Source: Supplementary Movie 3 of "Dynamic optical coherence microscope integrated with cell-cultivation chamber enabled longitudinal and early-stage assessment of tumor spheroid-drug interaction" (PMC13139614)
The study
The authors place a small cell-cultivation chamber (37 °C, 5% CO2) under a dynamic optical coherence tomography microscope and image living human breast cancer (MCF-7) spheroids, label-free, during treatment with anti-cancer drugs at several concentrations.

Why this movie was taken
It is one of a set covering untreated spheroids and three doxorubicin (DOX) doses; this one is 1 µM DOX, added on day 5 of culture. One spheroid in a flat-bottom well is shown as a cut-away 3D rendering. Left panel: LIV, the variance over time of the OCT signal. Right panel: OCDS, the rate at which the signal loses correlation with itself. Both are read as intracellular motion; green is high, red is low. One volume every 4 h for 100 h, 26 frames; the clock is printed, and 0 hr is 2 h after drug addition. Each volume was shifted to centre the spheroid. Imaged field 1 × 1 mm; no scale bar.

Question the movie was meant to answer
Do the spheroid's size, shape and pattern of LIV and OCDS signals change during treatment with 1 µM DOX, and if so, when and where?

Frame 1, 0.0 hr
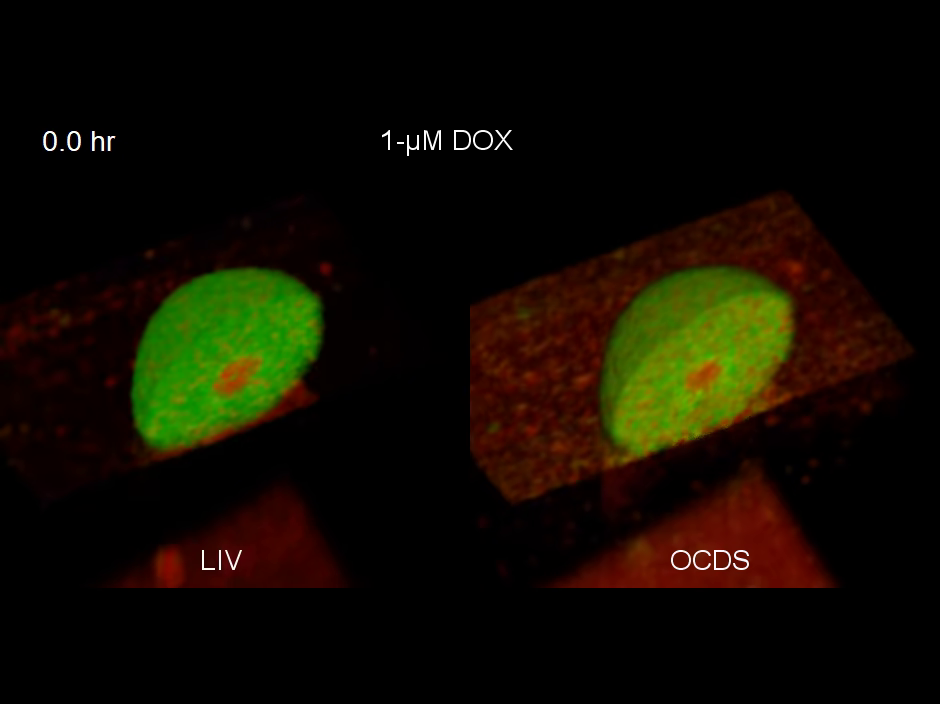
An MCF-7 spheroid is a ball of cohesive breast cancer cells with no blood supply, so oxygen, nutrients and drug must all diffuse in from the medium. Outer cells are usually well fed, while central cells can become starved, quiescent or necrotic. In living cells, ATP-driven transport and cytoskeletal activity keep organelles moving. LIV reports how strongly the scattered light fluctuates as a result, and OCDS how quickly it decorrelates, so the two need not agree.

Doxorubicin intercalates into DNA and traps topoisomerase II, causing double-strand breaks. MCF-7 cells have working p53 but lack caspase-3, so arrest, senescence or slow, atypical death are all plausible over the 100 h ahead.

Two hours after drug addition, the spheroid is compact, with a smooth, continuous margin and no sign of cell shedding. Its cells are active almost throughout: LIV is high from the surface to deep in the cut face, and OCDS is also high but more patchily mixed with slower spots. Only a small central core is low in both measures, consistent with stressed or dying cells at the end of the diffusion path. That core probably predates the drug, given how little time has passed, but no pre-treatment frame confirms this.

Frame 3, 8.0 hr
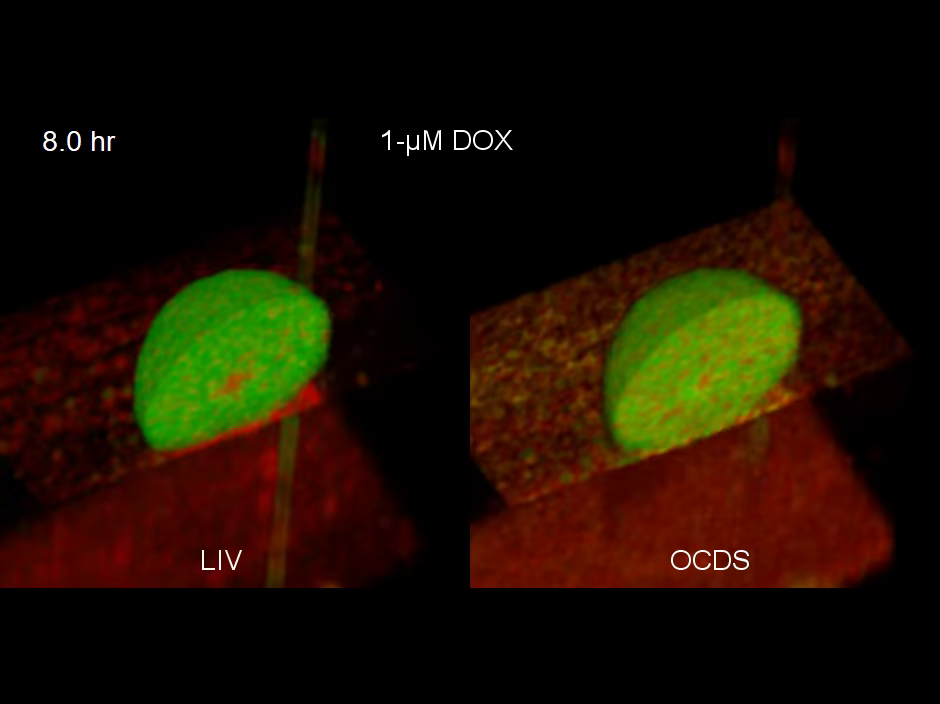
The spheroid's centre is losing its low-activity signature while the outer cells stay active. In OCDS the core fades by 4 h and by 8 h is only a few scattered slow spots; in LIV it shrinks more gradually and a small remnant persists. Intracellular scatterers there therefore seem to fluctuate faster than before, although the amplitude is still locally low.

This is unlikely to be a doxorubicin effect, because the untreated spheroid of the same set loses its slow OCDS core between 0 and 4 h as well. Some core cells may have been starved but alive and briefly recovered with fresh medium or handling before imaging, which is a guess. Loosened debris moving passively, or a cut shifted off the core's middle by recentring, could look similar. My earlier "stressed or dying" reading stays open.

The cut face is otherwise evenly active, and the outline is only a few percent wider, with the same dome shape and smooth margin. About 10 h after dosing, DNA damage may be accumulating, yet there is no visible shedding or collapse.

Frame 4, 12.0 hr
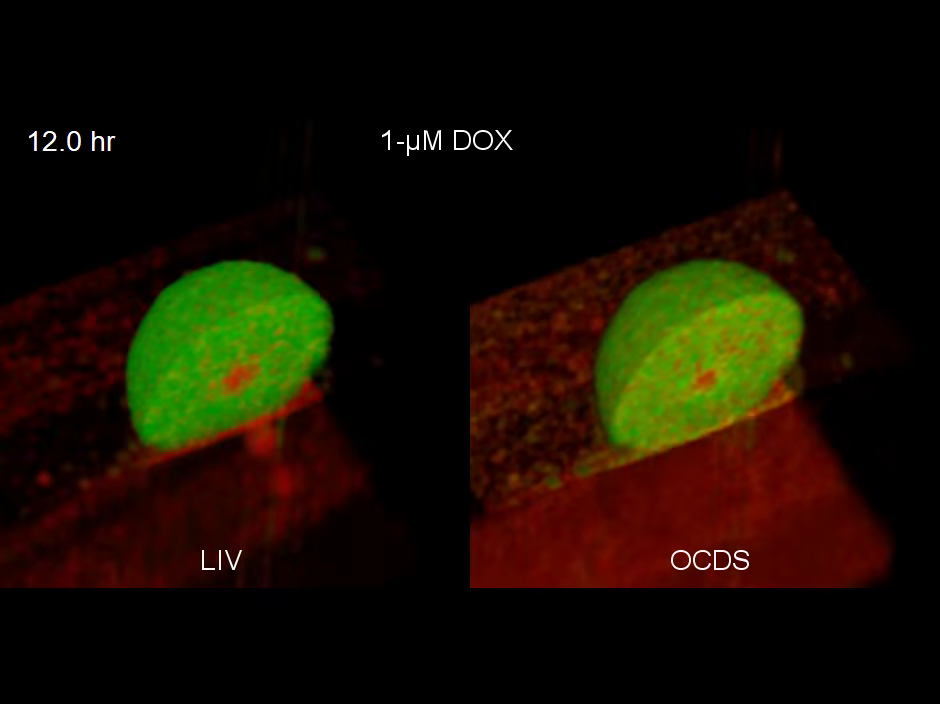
The spheroid's low-activity core is back in both measures. A compact centre of low LIV now coincides with a small cluster of slow OCDS, so scatterers there fluctuate weakly and decorrelate slowly, as expected where ATP-driven transport has run down. The OCDS fading at 4–8 h was transient; the untreated spheroid's core also dims and partly returns over the same hours, so this swing does not report the drug.

Around the core, slow OCDS spots are scattered through the interior but the cut face is no more mottled in LIV than at the start. Neither drug stress nor supply-limited quiescence has spread measurably beyond the centre.

The outer cells remain active and the margin smooth. The spheroid is now about 8% wider than at 0 h, close to the 6% gain of the untreated one, so its cells are probably still adding mass, as expected before arrest takes hold, although single volumes scatter by a few percent. A few small active specks lie on the well floor beside its base, possibly loose cells or debris, but I cannot say they came from it. About 14 h after dosing, there is still no overt breakdown.

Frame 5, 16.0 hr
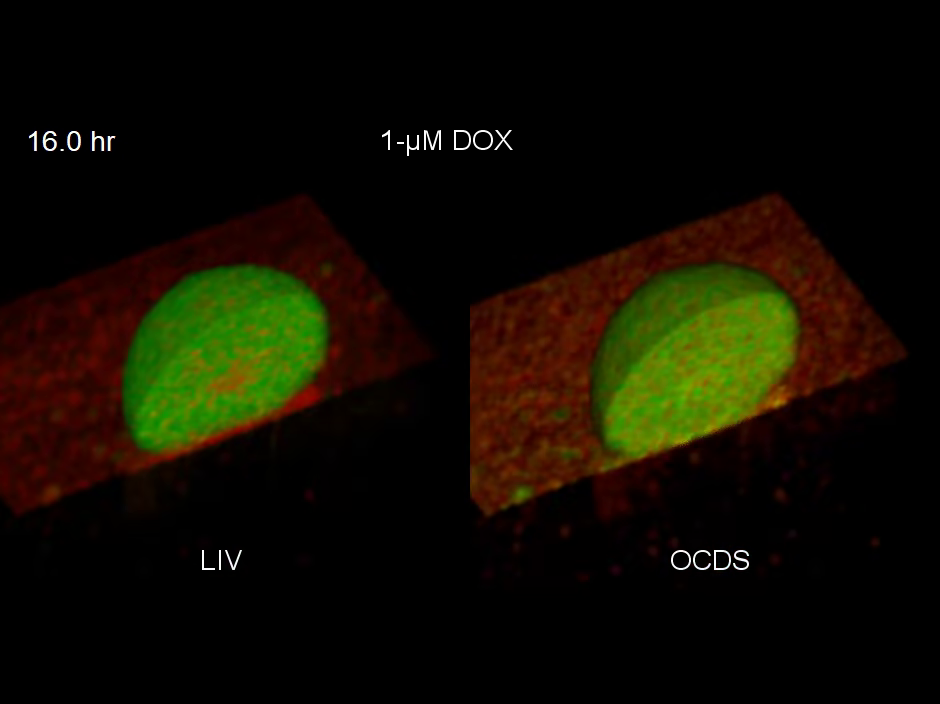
The spheroid's centre is now split between the two measures: LIV stays low there, over a broader and less sharply bounded patch than at 12 h, while the cluster of slow OCDS has dissolved into the mottle of the rest of the interior. Both readings come from the same volume, so a shifted cut alone cannot explain the split. Scatterers in central cells may be making small but rapid movements, or weak scattering there may let noise raise OCDS. Because the slow OCDS core has come and gone, my 12 h claim of "slow decorrelation" in the core was too firm; the low LIV is the steadier sign.

Around the core, low-LIV spots have become more numerous, continuing the mottling seen since 8 h. Probably more interior cells are losing motility, from drug stress or poor supply. About 18 h after dosing, the spheroid keeps its size, active outer cells and smooth margin, so cohesion holds.

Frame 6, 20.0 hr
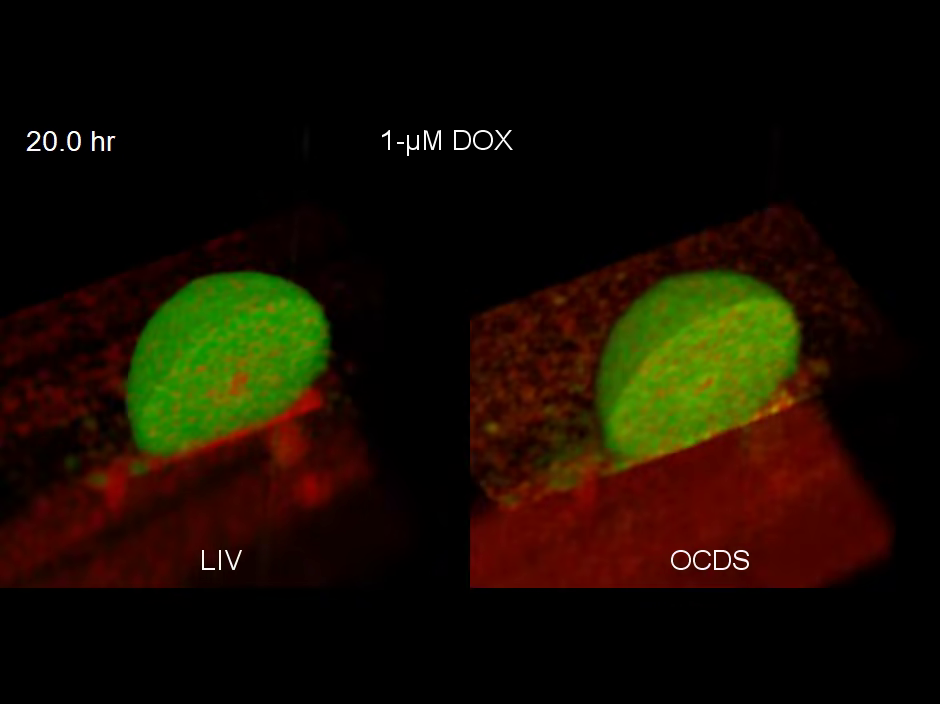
The spheroid's interior is holding its activity about 22 h after dosing, with no sign that the inactive centre is spreading. Low LIV has contracted from the broad patch at 16 h to a small, sharper spot, and a short streak of slow OCDS lies at about the same place. A few central cells, or their remains, therefore seem to move both weakly and slowly, consistent with poor supply, but the core's changing extent is still within the swings of earlier frames.

Around it, low-LIV spots are about as common as at 16 h, and still more common than in the first 12 h. The slight loss of motility among interior cells has therefore held without advancing. DNA damage and p53 signalling are probably under way, but arrested cells can keep transporting organelles, so neither measure need fall yet.

Over this step the spheroid keeps its size, active outer cells and cohesive margin. The floor's altered appearance likely reflects a shifted imaging volume, so the active specks by the base are not clear evidence of shedding.

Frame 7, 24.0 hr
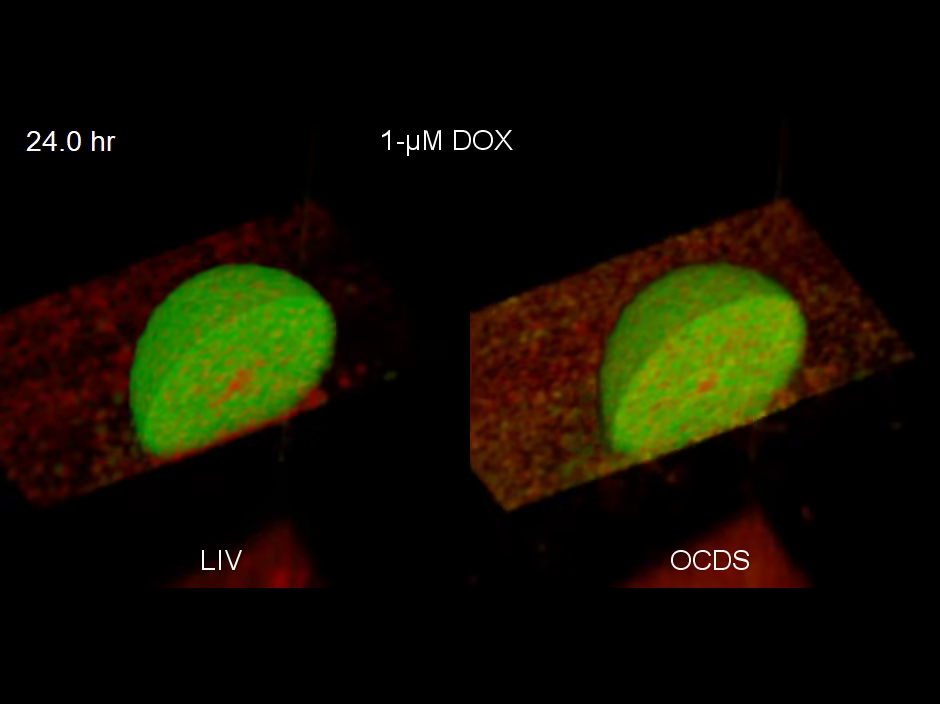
The spheroid's two measures agree again on a weakly and slowly moving centre, about 26 h after dosing. The low-LIV spot has spread into a small irregular patch, and the OCDS streak at the same site is now a compact slow cluster. Central cells with failing energy supply, or their remains, would give this pairing. The core is still no larger than in earlier frames, so it is not clearly progressing.

Around it, the interior looks more uneven, with slow OCDS spots and fast patches side by side, and low-LIV spots somewhat more numerous. Neighbouring cells may be diverging in how they respond to DNA damage, some slowing while others keep transporting organelles. However, OCDS texture has also changed on the cell-free floor, so part of this may be a signal-level effect.

The outer cells remain active and the margin smooth. The outline stays about 8% wider than at 0 h, so the spheroid is still enlarging overall, but the untreated spheroid has gained about 12% by now. Arrest may be starting to slow proliferation, although single volumes scatter by a few percent.

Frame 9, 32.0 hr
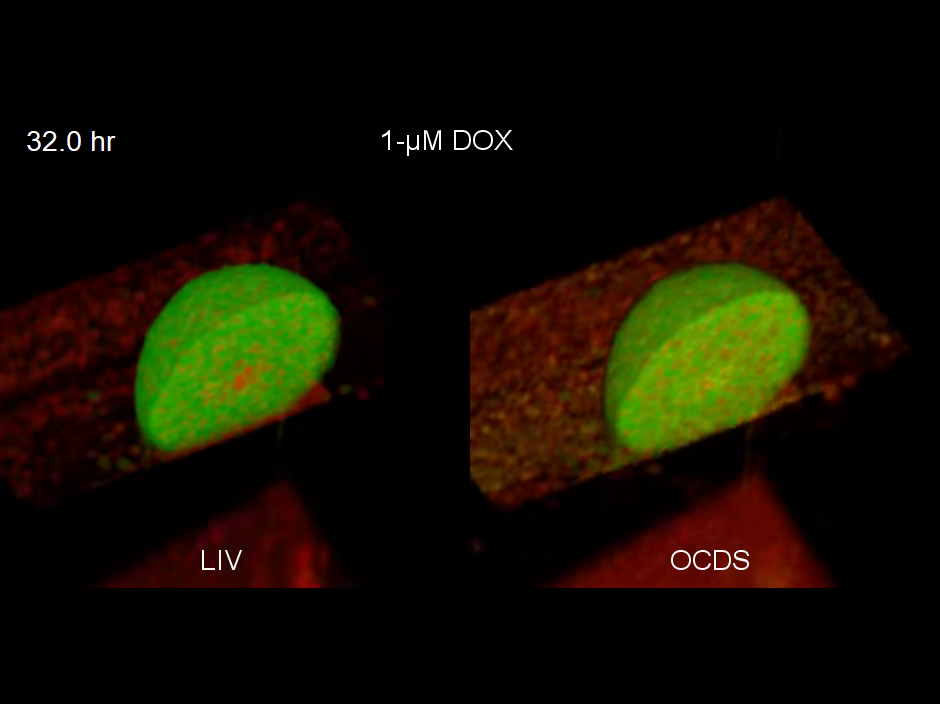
The spheroid's core again gives conflicting readings about 34 h after dosing. A small irregular patch of low LIV persists at the centre, while the slow OCDS cluster first weakened to an intermediate spot and has now almost merged with the surrounding mottle. Central scatterers therefore still fluctuate weakly, but no longer decorrelate distinctly slowly. Small, fast movements in stressed cells or loosening debris could do this, as could noise where scattering is weak. Since this split has now recurred, my 24 h pairing with failing energy supply was too firm.

Around the core, low-LIV spots became more numerous at 28 h, when a few also appeared on the outer surface, then receded in both places by 32 h. Inner cells are therefore not losing motility steadily; the swing is as large as any drug effect so far.

At 28 h many active specks lay on the floor beside the base, and at 32 h only a few remain. Loose cells or debris may be coming and going, or the shifted volume may show more or less of the floor layer. The spheroid stays enlarged, with a smooth margin. Its cells may be entering p53-driven arrest, which need not stop organelle transport or loosen cell–cell adhesion.

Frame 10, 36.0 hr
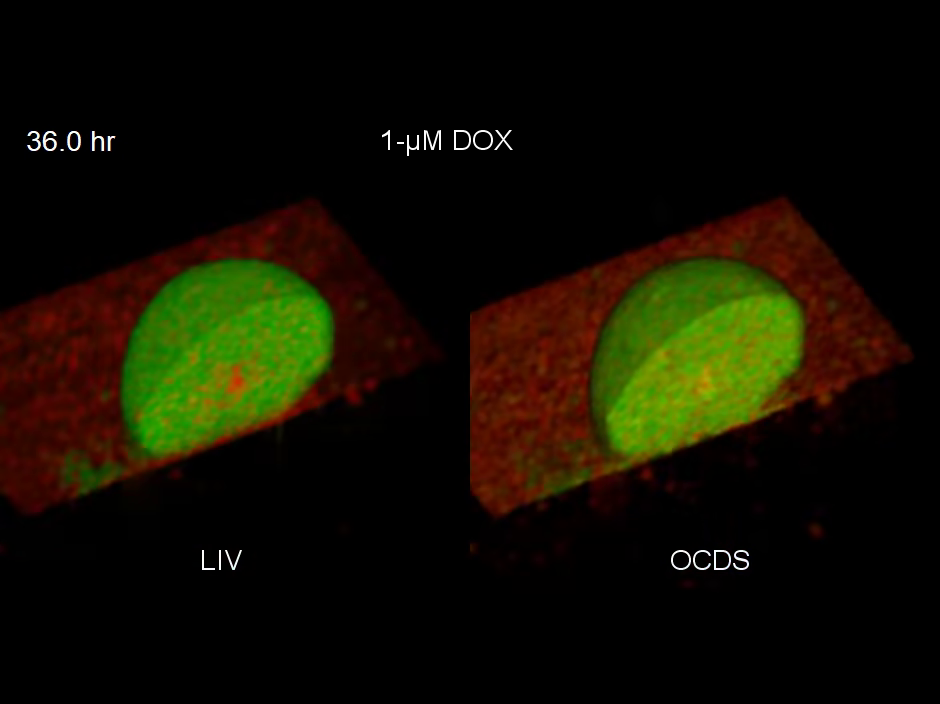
The spheroid's inner cells are keeping most of their motility about 38 h after dosing, and its inactive centre persists without clear expansion. Low LIV stays in a small, compact patch, and a small, slower OCDS cluster has re-emerged at the same site, though only at intermediate level. Central cells or their remains therefore again move weakly and somewhat slowly, as limited supply would produce, but this pairing has come and gone too often to mark progression. Low-LIV mottling around the core is about the same, so piecemeal loss of motility has not clearly advanced.

The outline is now about 12% wider than at 0 h, the widest so far, and the gain has built up over many volumes, so repositioning alone is unlikely. Continued proliferation or swelling of arrested cells could enlarge it. The untreated spheroid has widened by about 18%, so growth here is probably already slowed. The margin remains smooth.

On the floor beside the base, active specks, already numerous at 28 h, form a compact high-LIV patch, fainter in OCDS. Loose cells or drifting debris could produce it. The 0.1 µM spheroid also carries such specks under a smooth margin, so they need not mean drug-driven shedding.

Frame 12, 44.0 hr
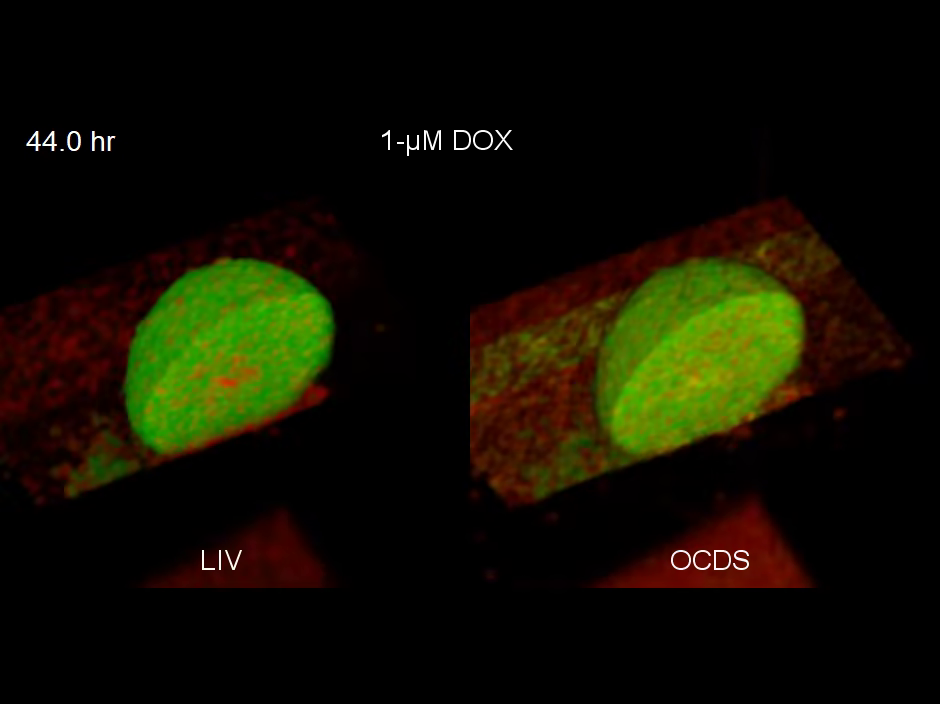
The spheroid's outer cells may be starting to change about 46 h after dosing, whereas earlier unevenness was mainly internal. Small low-LIV spots now dot the outer surface, faintly from 40 h and more clearly at 44 h, and the margin looks slightly rougher. Surface cells meet the drug first, so some may be losing motility or loosening as DNA damage takes hold. Surface spots also appeared briefly at 28 h, OCDS is not yet measurably slower there, and the imaging volume is clearly displaced at 44 h, so this needs to persist before I call it a response.

The core's low LIV persists as a short streak among scattered spots, while its OCDS cluster dissolved at 40 h and is now barely distinct, repeating the earlier split. The untreated spheroid has meanwhile kept a slow core that is becoming larger and clearer, so the drug may be preventing the usual build-up of a starved centre, perhaps because arrested cells add less mass.

The enlargement seen up to 36 h has stopped: the width is unchanged within error. The untreated spheroid keeps growing, so arrested proliferation is plausible. The active floor patch persists. Near the opposite end of the base, two low-activity clumps at 40 h are no longer seen at 44 h.

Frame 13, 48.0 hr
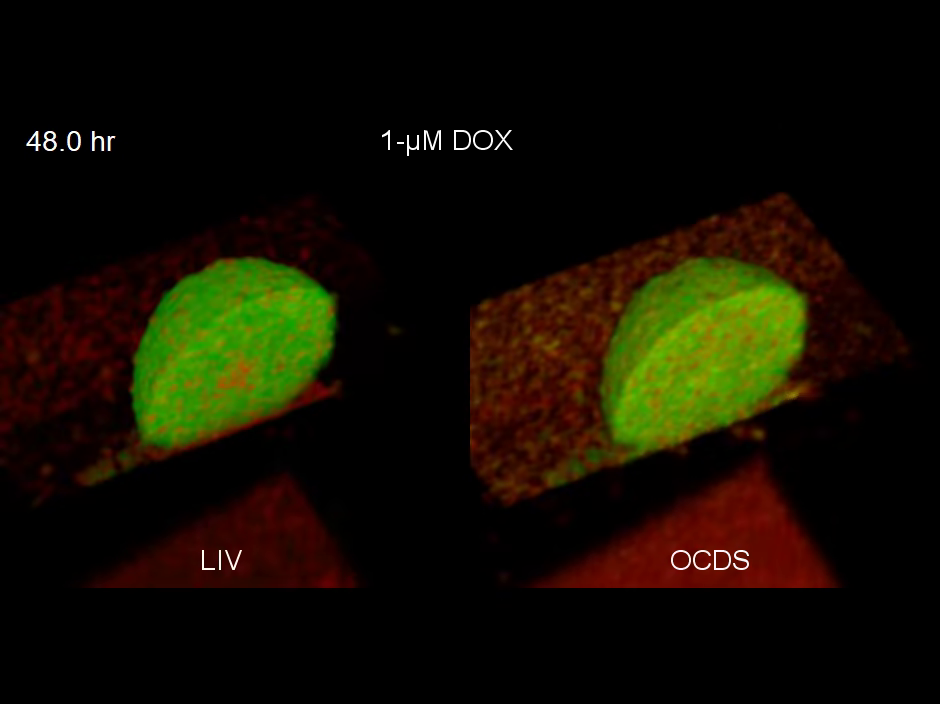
The spheroid's surface change has persisted, so a real change in the outer cells about 50 h after dosing is now more plausible. Low-LIV spots still dot the outer surface, and the margin is finely bumpy and more angular where it was smoothly rounded. Outer cells may be rounding up or loosening from neighbours as DNA damage takes hold, but OCDS remains mostly high there, so they have not broadly lost motility.

The outline is a few percent narrower, extending the slight decrease since 36 h. Arrested division with some cell loss could produce this, though it remains close to the positioning error.

In the core, low LIV has become a diffuse, speckled patch, while OCDS there is as fast as or faster than its surroundings. This favours weak but rapid fluctuations, from stressed cells, loosening debris or noise, over uniformly immobile cells.

The active floor patch has shrunk to a few rounded clumps in a narrow strip, so it does not show accumulating shed cells.

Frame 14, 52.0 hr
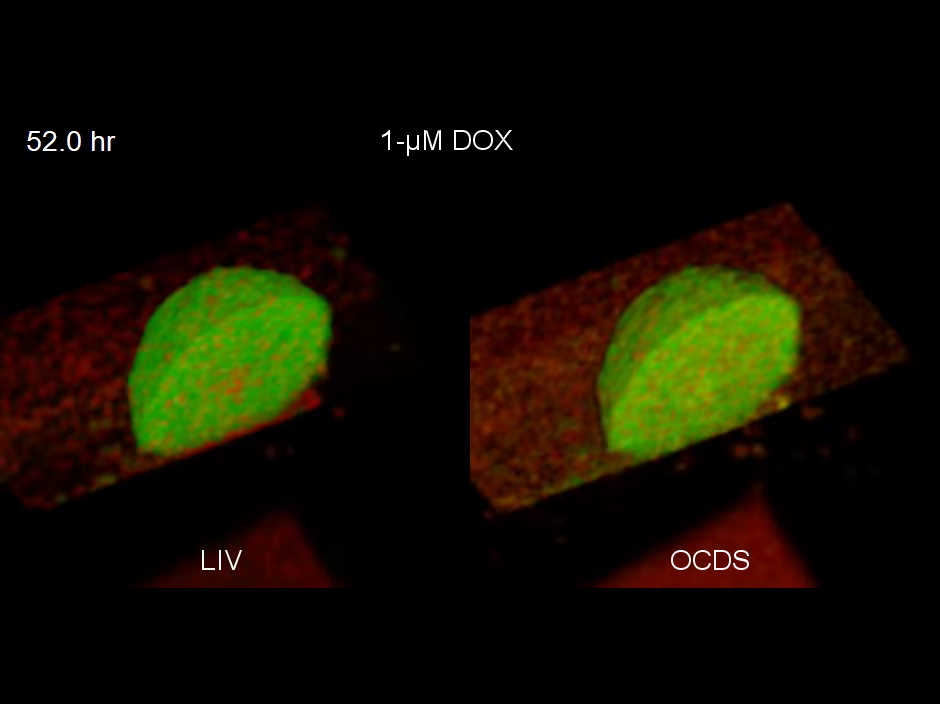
The spheroid's outer cells show their unevenness for a third consecutive frame, about 54 h after dosing, and it is now becoming visible in both measures. Low-LIV spots on the outer surface are at least as numerous as at 48 h, and OCDS there, earlier nearly uniform, now carries a few slower patches. Some surface cells may therefore be moving organelles both less and more slowly, as drug-damaged cells could, but most remain active and the OCDS change is a single step.

The spheroid has not shrunk further: its outline matches 48 h, so the slight narrowing I linked to arrested division or cell loss is not progressing. The margin stays finely bumpy but continuous, so cells still hold together.

In the core, low LIV persists as a speckled patch without a matching slow OCDS cluster. The active floor clumps beside the base have mostly gone, while a few weak specks lie near its opposite side; drifting debris or the displaced volume could explain both.

